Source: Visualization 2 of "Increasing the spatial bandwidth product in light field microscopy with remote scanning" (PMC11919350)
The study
The authors add a motorized tilting mirror to a light field microscope, which records both position and direction of light so that a volume can be computed from camera images without moving the sample. They test it on multicellular aggregates grown in alginate capsules or tubes.

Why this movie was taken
It is the live-imaging test. Human dermal lymphatic endothelial cells, cultured inside a tubular alginate membrane as an in vitro lymphatic vessel model, were imaged every 15 min for about 3 h with a 20X objective. The movie is a single-panel volumetric rendering of the epifluorescence signal, shown in orange on black. The signal is a nuclear marker; the paper names H2B-GFP for a fixed sample of these cells but does not name the marker for this live one. The printed clock runs from 0 to 165 min. Scale bar 100 µm. There are more distinct frames than 15-min time points, so the viewpoint may also change or frames may be interpolated; the paper does not say.

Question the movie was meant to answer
What happens, if anything, to the positions and arrangement of the labelled cells in the tube over a few hours?

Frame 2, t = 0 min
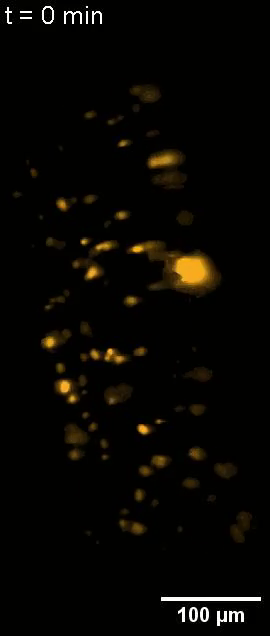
Human dermal lymphatic endothelial cells normally form the thin inner lining of lymphatic vessels, gripping matrix through integrins and each other through VE-cadherin junctions, and they migrate and rearrange as they build or remodel that sheet. Here they are confined in a tubular alginate membrane, which lets nutrients through but offers mammalian cells few adhesion sites unless matrix is added. In a similar alginate tube filled with gelatin, Matrigel, hyaluronic acid and fibrinogen, these cells lay scattered through the core on day 1, partly covered the wall by day 5 and lined it by day 7, doubling about every 30–40 h (PMC13331603); whether this tube holds such a matrix, and its age, are not given. Only nuclei are labelled, so each spot reports a cell's position, while junctions, cell outlines and the alginate stay unseen. The test is whether these cells hold their places, migrate or gather over about three hours, a span long enough for crawling but short for much proliferation.

At the start the cells are dispersed along roughly 450 µm of tube, mostly as separate nuclei about 10–15 µm across, with a few in pairs or short rows; no continuous lining can be made out. One far brighter body, some 35–50 µm wide, is too large for an ordinary nucleus and is probably a compact cell cluster or dying, strongly fluorescent material, though glare may enlarge it. Brightness differences may reflect marker level or depth, and stretched spots may be reconstruction blur rather than elongated nuclei.

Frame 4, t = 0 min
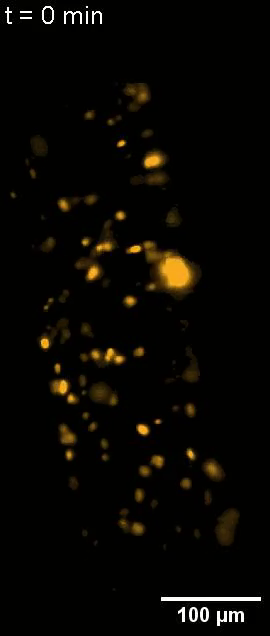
The cells have not demonstrably moved: the clock still reads 0 min, and the changes fit a turning viewpoint on one recorded volume. The brightest body and several nuclei on its side of the tube shift sideways by roughly 10–15 µm, while nuclei near the tube's middle barely shift and almost all keep their level along its length. Crawling endothelial cells would not be expected to move in such a coordinated, depth-like pattern.

The turn shows that the cells occupy different depths, so they are spread in three dimensions rather than in one flat sheet. That could mean attachment around the inner alginate wall or suspension through the lumen, and nuclei alone do not yet separate the two.

Several stretched nuclei now look rounder, supporting reconstruction blur along depth over true elongation. The brightest body also narrows, so part of its earlier width was probably this blur, though it still exceeds a single nucleus. The short row of nuclei stays together, making chance overlap less likely but not proving junctional contact.

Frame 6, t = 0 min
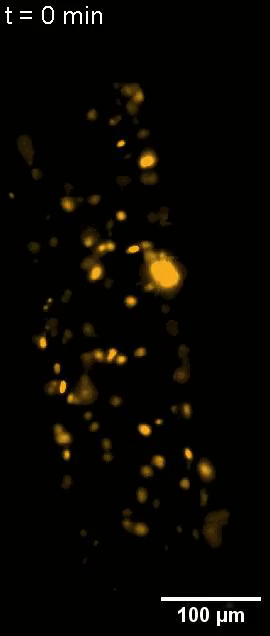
The endothelial cells still show no migration, gathering or division. The clock remains at 0 min, and the turning view accounts for the shifts: the brightest body moves about 10 µm sideways, while mid-tube nuclei move only 1–2 µm and some others drift the opposite way, all keeping their level along the tube.

The turn does help sort real neighbours from chance overlaps. The short row of nuclei and the pair above it still hold together, so these cells probably lie at similar depths, close enough for contact, though junctions remain unseen. By contrast, a blended spot at the tube's edge separates into a sharp and a dim nucleus, and a large hazy patch slides off one nucleus toward another. The brightest body also shifts more than the small nuclei beside it, so its apparent link to them may be partly overlap.

The dim patches change outline with viewing angle, making them more likely poorly resolved signal at depth than spreading or protruding cells.

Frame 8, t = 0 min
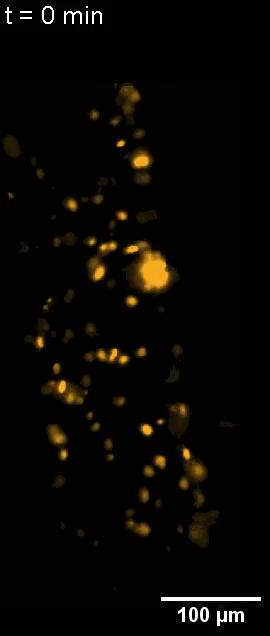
The endothelial cells still hold their places: the clock reads 0 min and the same recorded volume keeps turning, so no migration, division or gathering can be inferred.

The useful information is depth, and it shows order. Nuclei near the tube's midline shift about 2 µm one way, while most of those toward its two edges shift about 2–4 µm or more the other way, with the change following a smooth arch across the tube. The labelled cells therefore mostly lie on one curved face of the tube, and almost none sit at the inner depths where sharp edge nuclei are still seen. This favours cells against the curved wall, whether attached or merely settled there, over cells suspended throughout the core. The opposite face is not resolved, so a full ring cannot be claimed.

Several dim patches and the brightest body slide roughly 10–20 µm, so they lie farther away in depth and are blurred there. Faintness is thus a poor guide to marker level or cell health.

Beside the mid-tube pair, haze slides off a nucleus and leaves it compact, so that cell was overlapped rather than enlarged. The short row stays together, strengthening the case for real neighbours. The brightest body remains one mass but changes outline with angle, so its true size and cell number remain uncertain, and its ragged edge is not evidence of blebbing.

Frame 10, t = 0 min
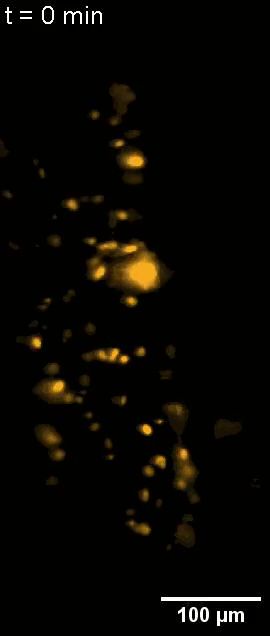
The endothelial cells still show no migration, gathering or division: the clock stays at 0 min and the same volume keeps turning. Mid-tube nuclei barely shift, while the brightest body slides about 10 µm sideways and the bright nucleus toward the narrow end about 7 µm.

What looks like gathering is overlap. Along one edge of the lower tube, a hazy patch slides about 11 µm until it lies between two sharper nuclei, making a false chain. Near the brightest body, the pair and the neighbouring nucleus seem to join as their signals smear sideways, probably because depth blur now lies more across the view. The short row keeps its length although its nuclei blend, so those cells remain the best candidates for real neighbours.

The brightest body now shows a core of about 25–30 µm inside a haze near 60 µm wide. The core still exceeds one nucleus, but the haze is no evidence of cells spreading outward.

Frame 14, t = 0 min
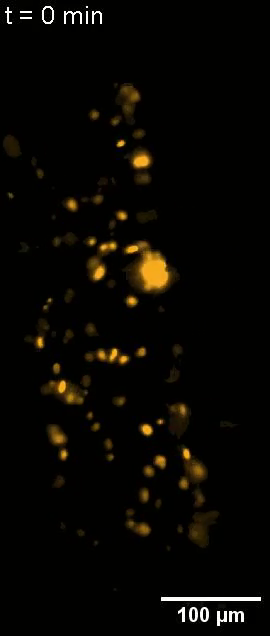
The endothelial cells still hold their places: at 0 min the view swings back the other way and the earlier shifts reverse, as expected for one recorded volume but not for crawling or gathering cells. The brightest body returns by about 10 µm while mid-tube nuclei stay nearly fixed.

With less blur across the view, the short row separates into four or five compact nuclei, mostly 10–12 µm apart and still in line, so these are real neighbours. Lymphatic endothelial cells spread in a monolayer usually keep their nuclei several tens of micrometres apart, so this tight spacing suggests these cells are rounded or crowded, probably touching, rather than flattened as a lining. Whether they formed junctions or simply settled together cannot be told.

The false chain along the lower edge breaks up as its hazy patch slides off the two sharper nuclei. Dim spots appearing near the tube's lower end are probably existing weak signals, not new cells.

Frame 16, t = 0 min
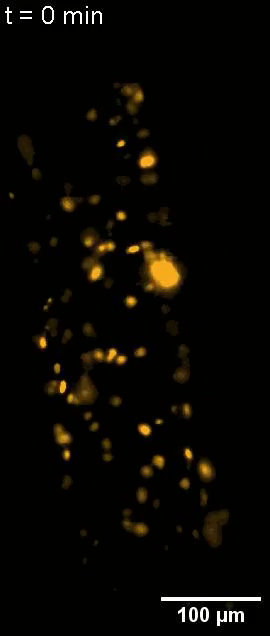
The endothelial cells still show no migration, gathering or division: the clock stays at 0 min and the same volume keeps turning. The brightest body slides another 10 µm or so, mid-tube nuclei shift about 2 µm in the opposite direction, and nuclei toward both edges mostly shift with the body. This opposed pattern repeats in this turn too, so the cells again fit a layer over one curved face of the tube rather than a suspension filling it.

The new view gives the clearest look yet at the brightest body. It pulls away from the elongated nucleus beside it, so that link was largely overlap. Its core is now a smoother oval about 30 µm across, with small spots at its edge. These may be separate nuclei, which would favour a compact cell cluster over a single dying cell, but reconstruction artefacts could look the same.

Lower in the tube, haze slides off sharp nuclei along both edges, revealing separate cells, while another dim patch moves about 19 µm onto a mid-tube nucleus and falsely enlarges it. The short row persists.

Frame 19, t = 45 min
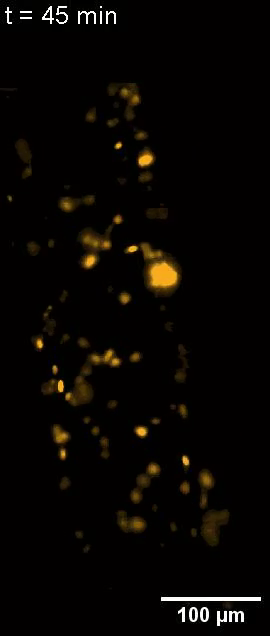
The endothelial cells now move over real time: as the clock advances to 45 min, they rearrange locally rather than as a whole. Near and far nuclei share a sideways drift of about 2–4 µm, so the view has probably stopped turning and that drift is not migration. On top of it, one bright nucleus beside the mid-tube pair travels about 12 µm toward the narrow end, mostly after 15 min, while several lower-tube nuclei near one another move 7–11 µm the other way. Nuclei within about 30 µm of each other tend to move alike, and those farther apart do not. Bulk flow would not do this; cells crawling while joined, or carried by matrix that neighbours are pulling, both could. At roughly 10–16 µm/h, slow crawling is plausible, and either reading means the cells have something to hold.

Contacts appear to differ in stability. The row's bright nuclei keep their 10–14 µm spacing while its dim end cell swings about 12 µm away. Lower down, two nuclei approach a third, narrowing the gap from about 24 to 17 µm. By 15 min a dim, thin signal also bridges the gap between the mid-tube pair and a nucleus toward the narrow end, while most signals fade; a stretched, faint nucleus or a reconstruction change could explain it. The brightest body stays put but rounds up and loses its marginal spots, which is suggestive of compaction only. No division is evident.

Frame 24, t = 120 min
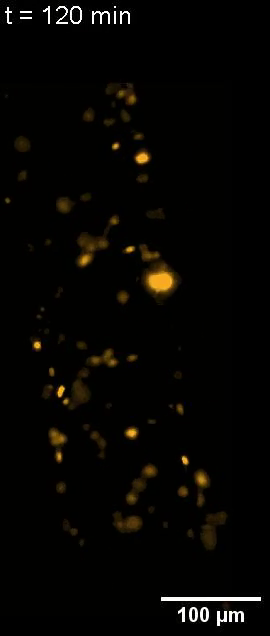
The endothelial cells keep rearranging individually, but most now move little: many bright nuclei follow a shared sideways drift of about 3 µm in 75 min. Against that drift, a bright lower-tube nucleus moves about 6 µm across the tube, fairly steadily, at roughly 5 µm/h. An elongated nucleus near one wall advances about 5 µm toward the wide end, mostly between 60 and 90 min, then tilts. Such separate timing fits slow crawling or local tugging better than flow, though rolling of loosely held cells remains possible.

Neighbours largely travel together. The short row keeps its spacing, and the three lower nuclei move as a chain, so these cells are probably attached to each other or to shared matrix.

After about 90 min the brightest body shifts some 6 µm toward the wide end while its core becomes smaller and flatter. Compaction is possible, but many nuclei also dim, probably through bleaching, which could shrink the visible core. For that reason, vanishing faint spots along the edges do not show cell loss. No division is evident.

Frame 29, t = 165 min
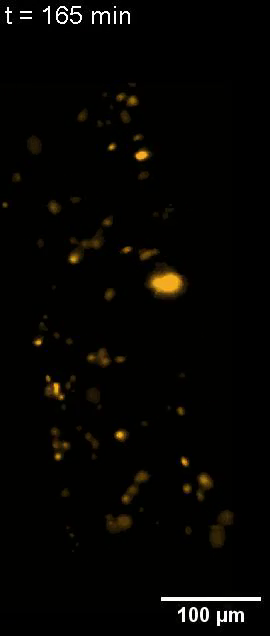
The endothelial cells keep making small local moves, and some neighbours draw closer together. The clearest approach is along one lower wall, where a compact nucleus moves about 7 µm toward the wide end as its bright elongated neighbour moves about 3 µm the other way, closing their gap from about 22 to 13 µm. Beside the mid-tube trio, another nucleus closes its gap from about 20 to 14 µm, mostly between 135 and 150 min. The lower three-cell chain shortens from roughly 33 to 28 µm as its end cell moves toward the others. Such approaches fit cells pulling on one another through junctions or shared matrix, but the pulling itself is unseen.

Attraction is not general: an isolated nucleus near the brightest body moves away by about 7 µm beyond the shared drift, and a tight cluster on the same lower wall comes apart into separate spots, although fading may exaggerate those gaps. The lower-tube nucleus continues across the tube at some 7 µm/h, a persistence that favours crawling over random rolling.

At 165 min the view turns again, so the brightest body's last 10 µm slide and widening are not cell behaviour. Before that its core hardly changed, so compaction gains no support. Dim signals fade, probably through bleaching. Over 165 min the cells stay dispersed, without visible division or a continuous lining.

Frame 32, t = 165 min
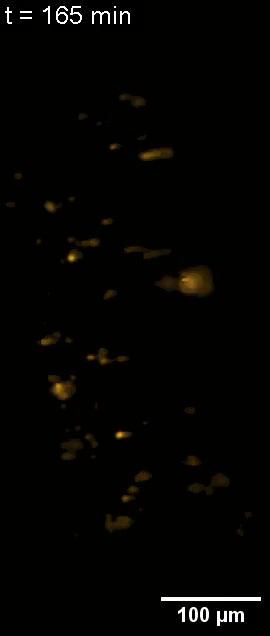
The endothelial cells show no migration, division or death here: the clock stays at 165 min while the view turns. The brightest body slides about 24 µm sideways and nuclei toward the tube's edges near the lower end move some 3–9 µm the same way, but mid-tube nuclei barely shift.

The turn tests the late rearrangements. The lower three-cell chain keeps its spacing to within 1–2 µm, so its cells lie at similar depths. They are probably real neighbours, and a depth difference is now a weaker explanation for their earlier approach. The mid-tube trio also stays together. The difference between midline and edges also shows that the cells still lie over a curved face of the tube, as they did at 0 min, so the late moves took place along that face rather than dispersing the cells into the core.

The brightest body spreads into a dim mass with a fainter side lobe. Two components at different depths are possible, but so is blur along depth, which also joins the two nuclei beside it into a false bridge. Many signals dim or vanish within this single time point, so bleaching or cell loss cannot explain it. The earlier fading between time points came before this turn, so bleaching remains its probable cause.

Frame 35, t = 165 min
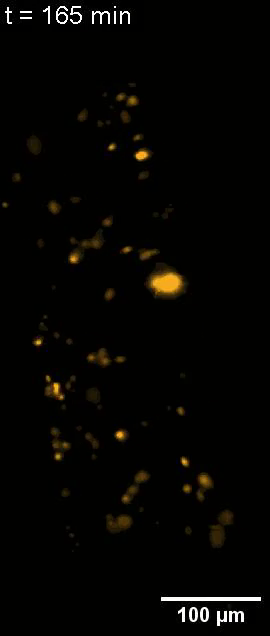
The endothelial cells again show no migration, division or death: the clock stays at 165 min while the view swings back. The brightest body returns by about 23 µm, while the lower three-cell chain and mid-tube trio barely shift, which supports them as real neighbours at similar depths.

Many dimmed nuclei reappear, including some along the lower tube, so those cells were never lost and this loss of signal was a viewing effect. The bridge beside the brightest body splits into two separate nuclei, removing that evidence of contact. The body's side lobe merges into one bright core about 32 by 21 µm, so a two-part structure remains unproven.

Along one lower wall, a hazy mass resolves again into several small compact spots. The three brightest were already separate at 0 min and can be followed through the time points as they drew together, and other isolated nuclei now look about as small. They are therefore probably neighbouring cells that have moved closer, not pieces of a nucleus that broke up during the recording. Nearby haze separates into three or four distinct spots, probably crowded cells.

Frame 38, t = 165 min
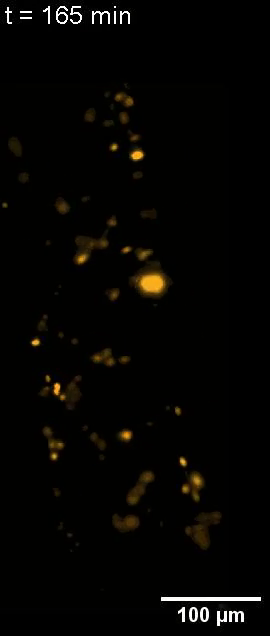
The endothelial cells show no migration, division or death: the clock holds at 165 min while the view keeps turning. The brightest body slides about 15 µm sideways and its core narrows to under 25 µm, which is not compaction. The lower three-cell chain shifts together by only about 3–8 µm and keeps its length near 27 µm, so its cells remain good candidates for real neighbours although their signals now blend.

The small spots along the lower wall stay sharp and nearly fixed, as expected of separate neighbouring nuclei at one depth that have drawn together. Elsewhere, several faint specks merge into one patch, so speckling of dim signals is not evidence of fragmentation.

Haze sliding up to about 20 µm approaches those wall spots and also builds a false cluster at the tube's wide end. The faint strand linking a mid-tube group to a nearby nucleus has been there at most time points since 15 min. It is too weak to interpret firmly: a dim, stretched nucleus or a reconstruction link could produce it, and a nuclear marker would not be expected to reveal a cell process.

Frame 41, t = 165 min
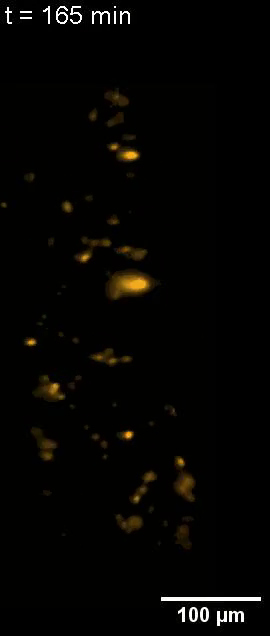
The endothelial cells show no migration, division or death: the clock stays at 165 min and the view keeps turning. The brightest body's core slides about 14 µm sideways, while its haze spreads over a dim nucleus beside it. That nucleus is hidden rather than engulfed or lost, and the body's new lopsided shape is largely this overlap plus blur along depth.

The lower three-cell chain again separates into compact nuclei, still about 27 µm from end to end, so its cells remain the best-supported neighbours. The mid-tube strand fades while the nuclei it joined keep their spacing. Because it also vanished in the opposite oblique view at this same time point, the fading is a viewing effect and does not reveal what the strand is.

Along the lower wall, haze slides roughly 20 µm onto the small spots and blends with them. This merging is overlap, because the same spots were sharp and separate a moment earlier. A dim patch at the tube's far edge slides out of view, so its absence is not cell death.

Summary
Human dermal lymphatic endothelial cells normally line lymphatic vessels as a thin sheet, moving by gripping matrix and pulling on neighbours. Here an alginate tube confines them. Alginate itself offers few adhesion sites, and only nuclei are labelled. At 0 min the turning view shows separate nuclei spread over one curved face of the tube, with almost none in the core at depths that can be checked, a row of four or five nuclei mostly 10–13 µm apart, and one much brighter body too large for a single nucleus.

Between 0 and 45 min some nuclei moved up to about 12 µm. Close neighbours tended to move alike and distant ones did not, which fits slow crawling of joined cells or local tugging on shared matrix better than flow. From 45 to 120 min most moved little beyond a shared drift, while one lower-tube nucleus kept crossing the tube at 5–7 µm/h through to 165 min. Between 120 and 165 min a few neighbours drew closer, most clearly two along a lower wall whose gap closed from about 22 to 13 µm. Signal fell by roughly half at an unchanged view, probably through bleaching. Turning at 165 min produced large apparent shifts, dimming and false bridges, but no cell behaviour. No division or continuous lining was evident.

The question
Largely answered for position, not for cause. The labelled cells kept their overall arrangement for 165 min: they stayed dispersed over a curved face of the tube, most shifting only a few micrometres beyond the drift, with some local approaches and separations, and they neither gathered generally nor closed into a lining. The 0 to 165 min views before the final turn carry the evidence for movement. The turning views test depth: midline and edge nuclei shift oppositely at both 0 and 165 min, which places the cells near the wall rather than throughout the core, and they support the short row and the lower three-cell chain as real neighbours. The opposite face is not resolved. Active migration is likely for some cells but unproven, because neighbours and matrix could carry them. Nuclei alone cannot show junctions, true wall attachment or an open lumen.

In a similar matrix-filled alginate tube these cells went from scattered through the core on day 1 to partial wall coverage on day 5 and a monolayer on day 7, with a 30–40 h doubling time (PMC13331603). Against that pace, small moves and no visible division in under three hours are expected.

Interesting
First, neighbours within about 30 µm move alike, and the lower chain and the lower-wall nuclei shorten their spacing. They could be cells joined and pulling together, or cells embedded in a matrix that others deform. I am fairly confident of the shared movement, but not of its cause. VE-cadherin imaging and matrix-bound beads, with calcium chelation or myosin inhibition, would test this.

Second, the brightest body, with a core of roughly 20–30 µm, could be a compact cluster or strongly fluorescent dying material. Its size varies with viewing angle and brightness, so I am unsure which, and compaction is unsupported. Confocal imaging with a membrane label and a viability dye would separate these. The small spots along the lower wall need no such explanation: the main ones were separate from the start and are probably intact neighbouring nuclei.

Third, one lower-tube nucleus moved persistently across the tube, about 12 µm beyond the drift, while most cells barely moved, suggesting that motility differs between cells, perhaps with local adhesion. Confidence is moderate for the movement and low for the cause. Longer 3D tracking with fixed beads, in plain versus RGD-modified alginate, would test it.

